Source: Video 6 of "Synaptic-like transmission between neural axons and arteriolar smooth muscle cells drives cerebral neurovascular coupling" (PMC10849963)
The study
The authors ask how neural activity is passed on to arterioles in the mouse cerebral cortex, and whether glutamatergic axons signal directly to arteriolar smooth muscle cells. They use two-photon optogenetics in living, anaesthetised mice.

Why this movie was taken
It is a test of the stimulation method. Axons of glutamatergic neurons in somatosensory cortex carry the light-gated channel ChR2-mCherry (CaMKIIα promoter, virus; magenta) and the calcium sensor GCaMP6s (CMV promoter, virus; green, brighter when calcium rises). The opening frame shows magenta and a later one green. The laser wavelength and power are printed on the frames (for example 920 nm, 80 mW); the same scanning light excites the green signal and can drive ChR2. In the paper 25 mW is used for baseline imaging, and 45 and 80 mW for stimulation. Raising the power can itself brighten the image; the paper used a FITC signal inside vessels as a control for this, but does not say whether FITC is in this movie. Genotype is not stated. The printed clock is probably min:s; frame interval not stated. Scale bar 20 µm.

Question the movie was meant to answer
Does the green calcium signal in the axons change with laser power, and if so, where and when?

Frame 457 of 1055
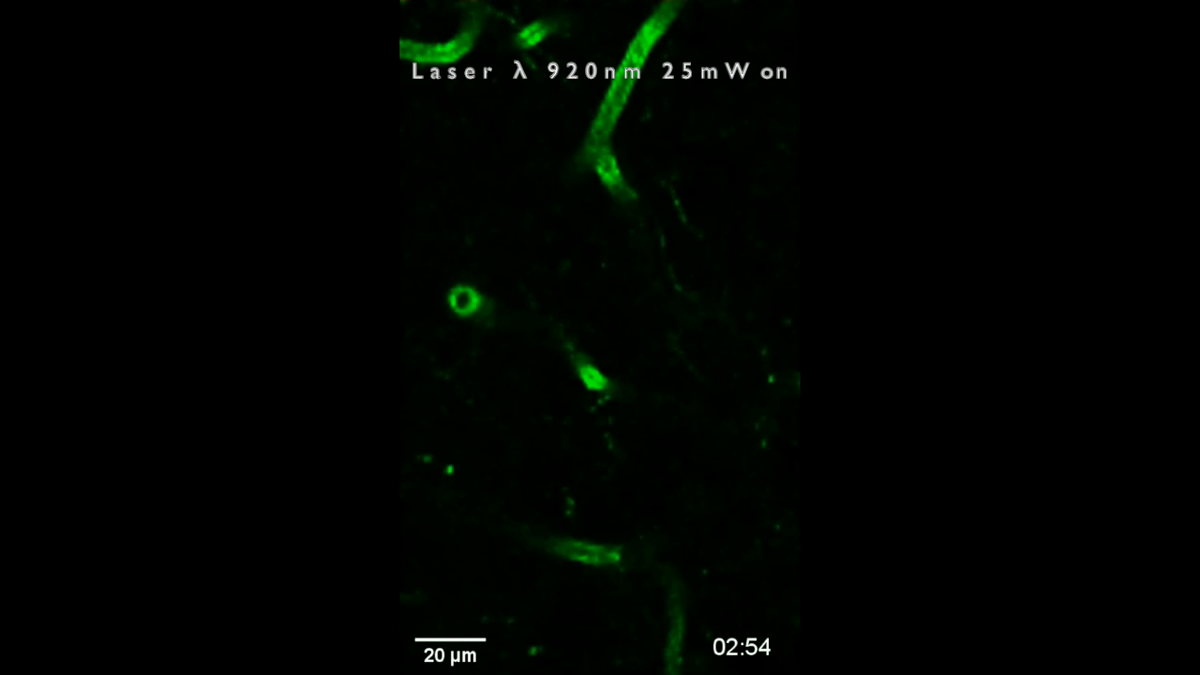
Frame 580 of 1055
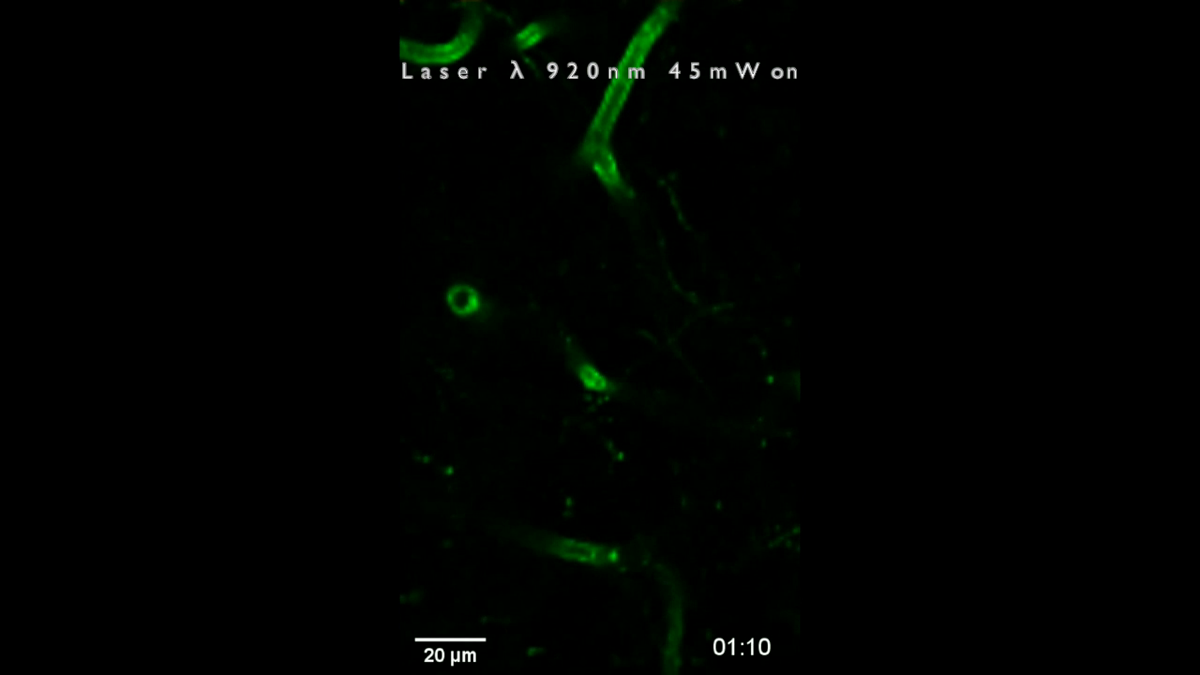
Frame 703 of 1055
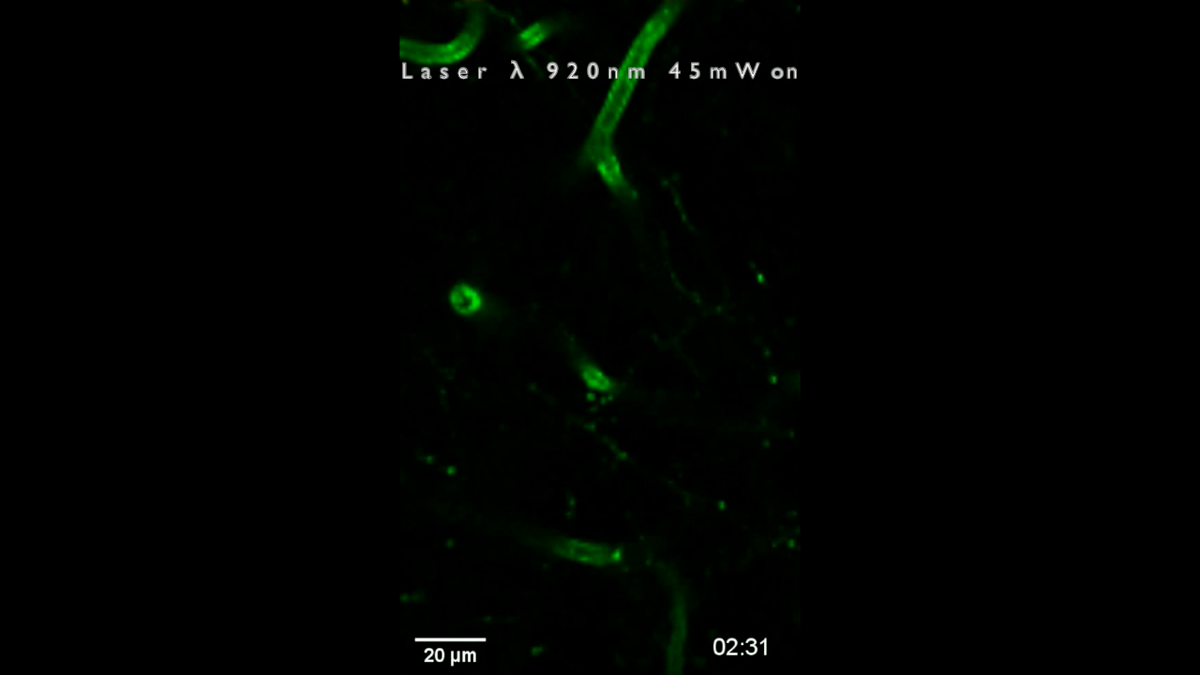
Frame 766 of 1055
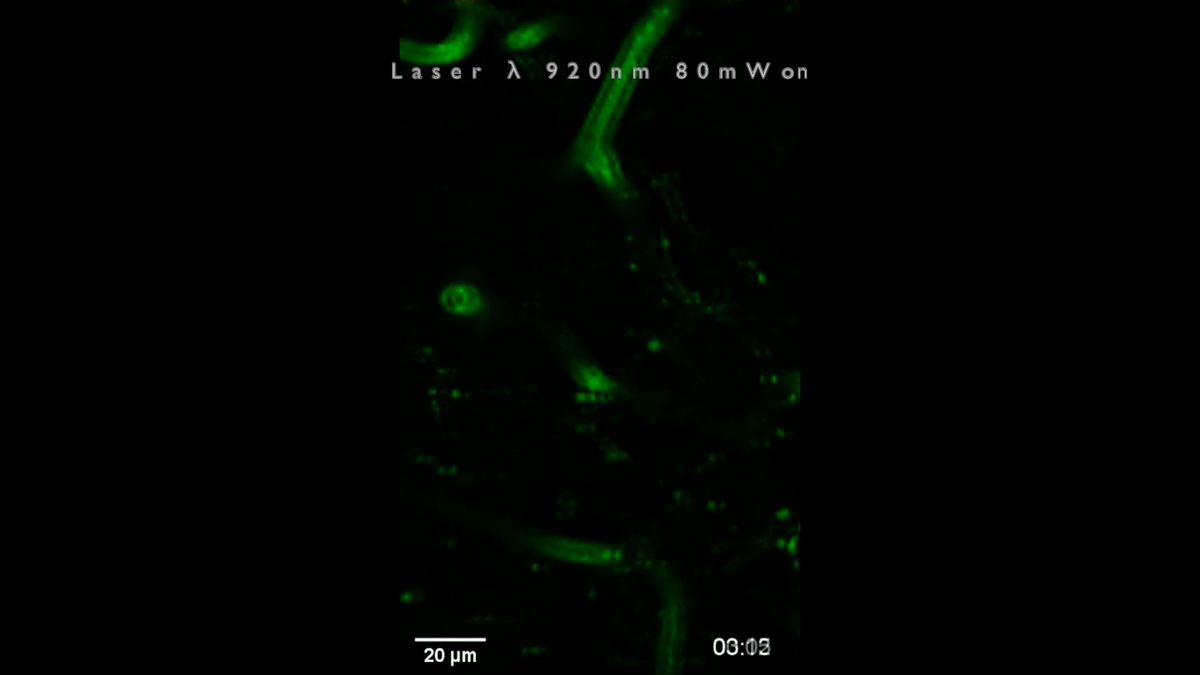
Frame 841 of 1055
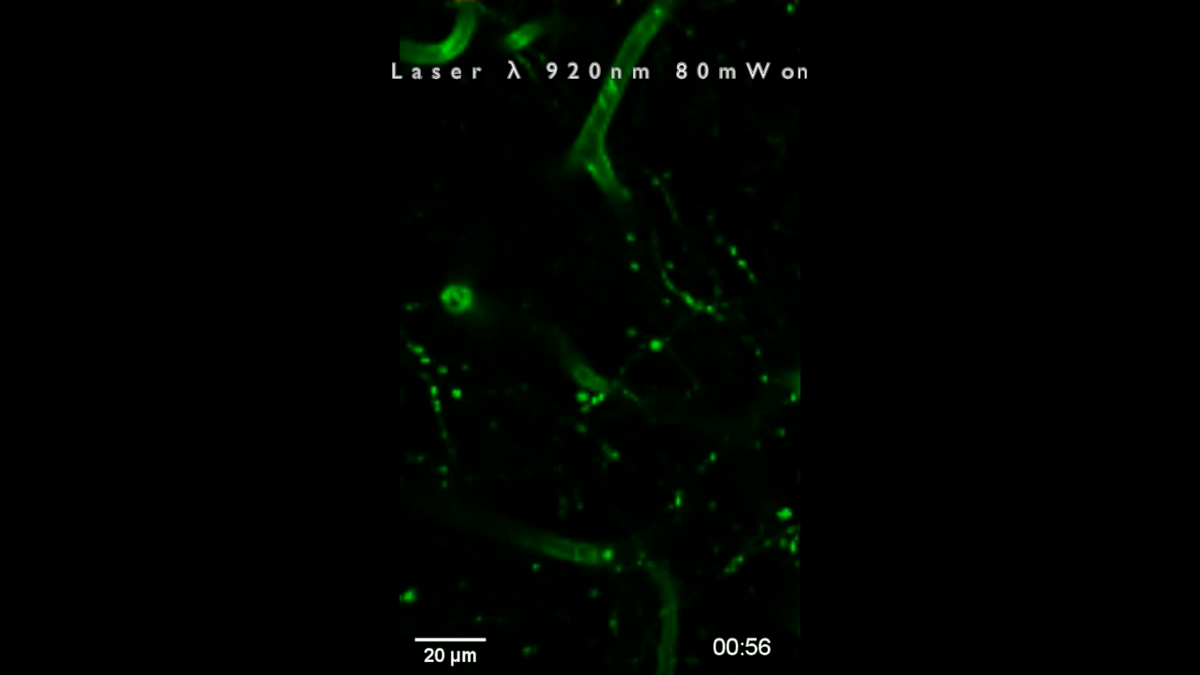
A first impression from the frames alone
Axonal calcium builds over tens of seconds to minutes at constant 45 mW, much slower than ChR2 opens. Seen: the first minute after the step to 45 mW shows little beyond faint fibres. Isolated events follow (about 00:37-01:07), then several overlapping ones (about 02:05-02:24). A diagonal row of beads becomes clear only around frames 690-746, and repeated bursts in the curving fibre come from about 02:52. Power is fixed and the vessels do not brighten. Known: ChR2 opens within milliseconds and GCaMP6s lags by less than a second to a few seconds, so direct drive alone should not need minutes. Inference: something may accumulate, such as extracellular potassium, residual calcium, mild heating, network recruitment or glial feedback. Slow focal drift and fluctuating anaesthesia are the main ordinary alternatives.

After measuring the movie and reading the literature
Some axon beads brighten slowly under constant laser
In one movie of mouse cortex, about a quarter of the measured bright spots along light-sensitive nerve fibres (21 of 83) brightened slowly over half a minute to two and a half minutes while the stimulating laser was held at a middle power, although blood vessels in the same field did not brighten.

What the claim most needs cannot be run: there are no ChR2-free axons, no focus marker and no second 45 mW scan, and each power was shown once in rising order. What follows is one field.

The movie asks whether axonal calcium follows laser power. At 45 mW it does so slowly, in a minority of beads. Beads chosen only from the 80 mW images changed little through three minutes at 25 mW (1 of 83 up, 5 down). Through three minutes at 45 mW, 21 rose, 3 fell and 59 did neither; at 80 mW 48 rose and 19 fell. In a second set, 22 rising beads reached half their rise at 33 to 144 s. Vessels dimmed slightly, so gain is not the cause.

Several measurements narrow the first reader's account. A steadily growing event rate is not established: after pooling beads that flash together, the halves of the 45 mW period gave 30 and 39 events, p=0.34. The largest burst, near 120 s, directly follows a sideways step of about one pixel, and after it growth stops (11 up, 8 down). Beads already visible at 25 mW show no net rise (6 up, 8 down of 35). A brief early response would be hidden by the cross-fade.

Focus drift is the main rival. Against it as the sole cause, 12 of 83 beads had risen and 2 fallen before the sideways step, in 13 of 15 field blocks; lateral drift was larger at 25 mW without a rise; and most vessel outlines hardly changed, although the lower vessel changed somewhat. For it, some smooth ramps reset when the field was repositioned. I give calcium 0.5 and focus 0.25.

The cause is untested. The argument from ChR2's fast opening is weak, because the scanned beam dwells microseconds per pixel and acts as brief repeated pulses; slow recruitment near threshold is then unsurprising (inference). Nothing here separates potassium, residual calcium, network activity or heat.

The source paper says 45 and 80 mW activate axons and shades a deepening calcium frequency during 80 mW, without a trace. Supplementary Fig. 12, which belongs to this movie, could not be opened. The nearest other paper opened, PMC8177884, shows 920 nm scanning driving another blue opsin. What is left as new is a slow, bead-by-bead time course at fixed 45 mW in one field. Decisive test: equal 45 mW scans of ChR2-positive and ChR2-free axons with a focus reference.

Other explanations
1. Focal drift (0.25 as main cause; likely contributes). For: sideways step just before the burst; repositioning by about 10 px at the 80 mW start, where bead 433,108 resets from 32 to 4; smooth ramps with shot-like noise; the oval vessel box changes in 45 mW (0.998 to 0.94) but not 25 mW, though it includes beads; lower-vessel match falls to 0.984. Against: 21 up versus 3 down; rise before the step; lateral drift larger at 25 mW (5.5 px against 2.9) without a rise; oval body 0.996, capillary 0.995, ring 0.997.
2. Spontaneous network bursts or changing anaesthesia (0.15). For: the burst spans separate fibres and then fades; time and power are confounded. Against: no similar burst in three minutes at 25 mW; smooth bead ramps.
3. Heating or phototoxic calcium load (0.1). Untested here; the paper reports no injury 24 h after 5 min at 80 mW.
4. Gain or display scaling: rejected within a power, as vessels and background do not rise; it limits comparison between powers.
5. Glial or aSMC feedback: untested.

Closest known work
Nearest: PMC10849963 (source, opened): same preparation; says 45 mW activates axons, and shades a growing calcium frequency at 80 mW. Left as new: only the slow, bead-by-bead time course at fixed 45 mW in one field.
PMC8177884 (opened, passages): 920 nm raster scanning at 30-35 mW raises spiking of stCoChR cells; different opsin, cell bodies, 11 Hz; no minutes-long build-up in the passages read.
PMC12831606 (opened, passages): 920 nm imaging makes C1V1 responses decline; opposite direction.
PMC7685170 (opened, passages): slow-decaying presynaptic calcium after spike trains, on seconds or less.
PMC12136302 (not opened, abstract in search): potassium build-up from spiking leading to spreading depolarization; a possible mechanism only.

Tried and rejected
Repeated frames: none. Gain or whole-field brightening within a power: rejected. Bead-selection bias: with 80 mW-only beads the rise stays; with 25 mW-only beads it does not (6 up, 8 down of 35). Motion step as sole cause: rejected, as 12 of 83 rose before it, but it may add to the later burst. Pixel-event count: noise-dominated at 25 mW. Rising pooled event rate: not significant; the circular-shift result (0 of 5,000) is not relied on because beads are not independent. mCherry at risers: 210 against 184, p=0.06, alignment correlation only 0.36. Searches for heating, potassium and photodamage: no direct match.

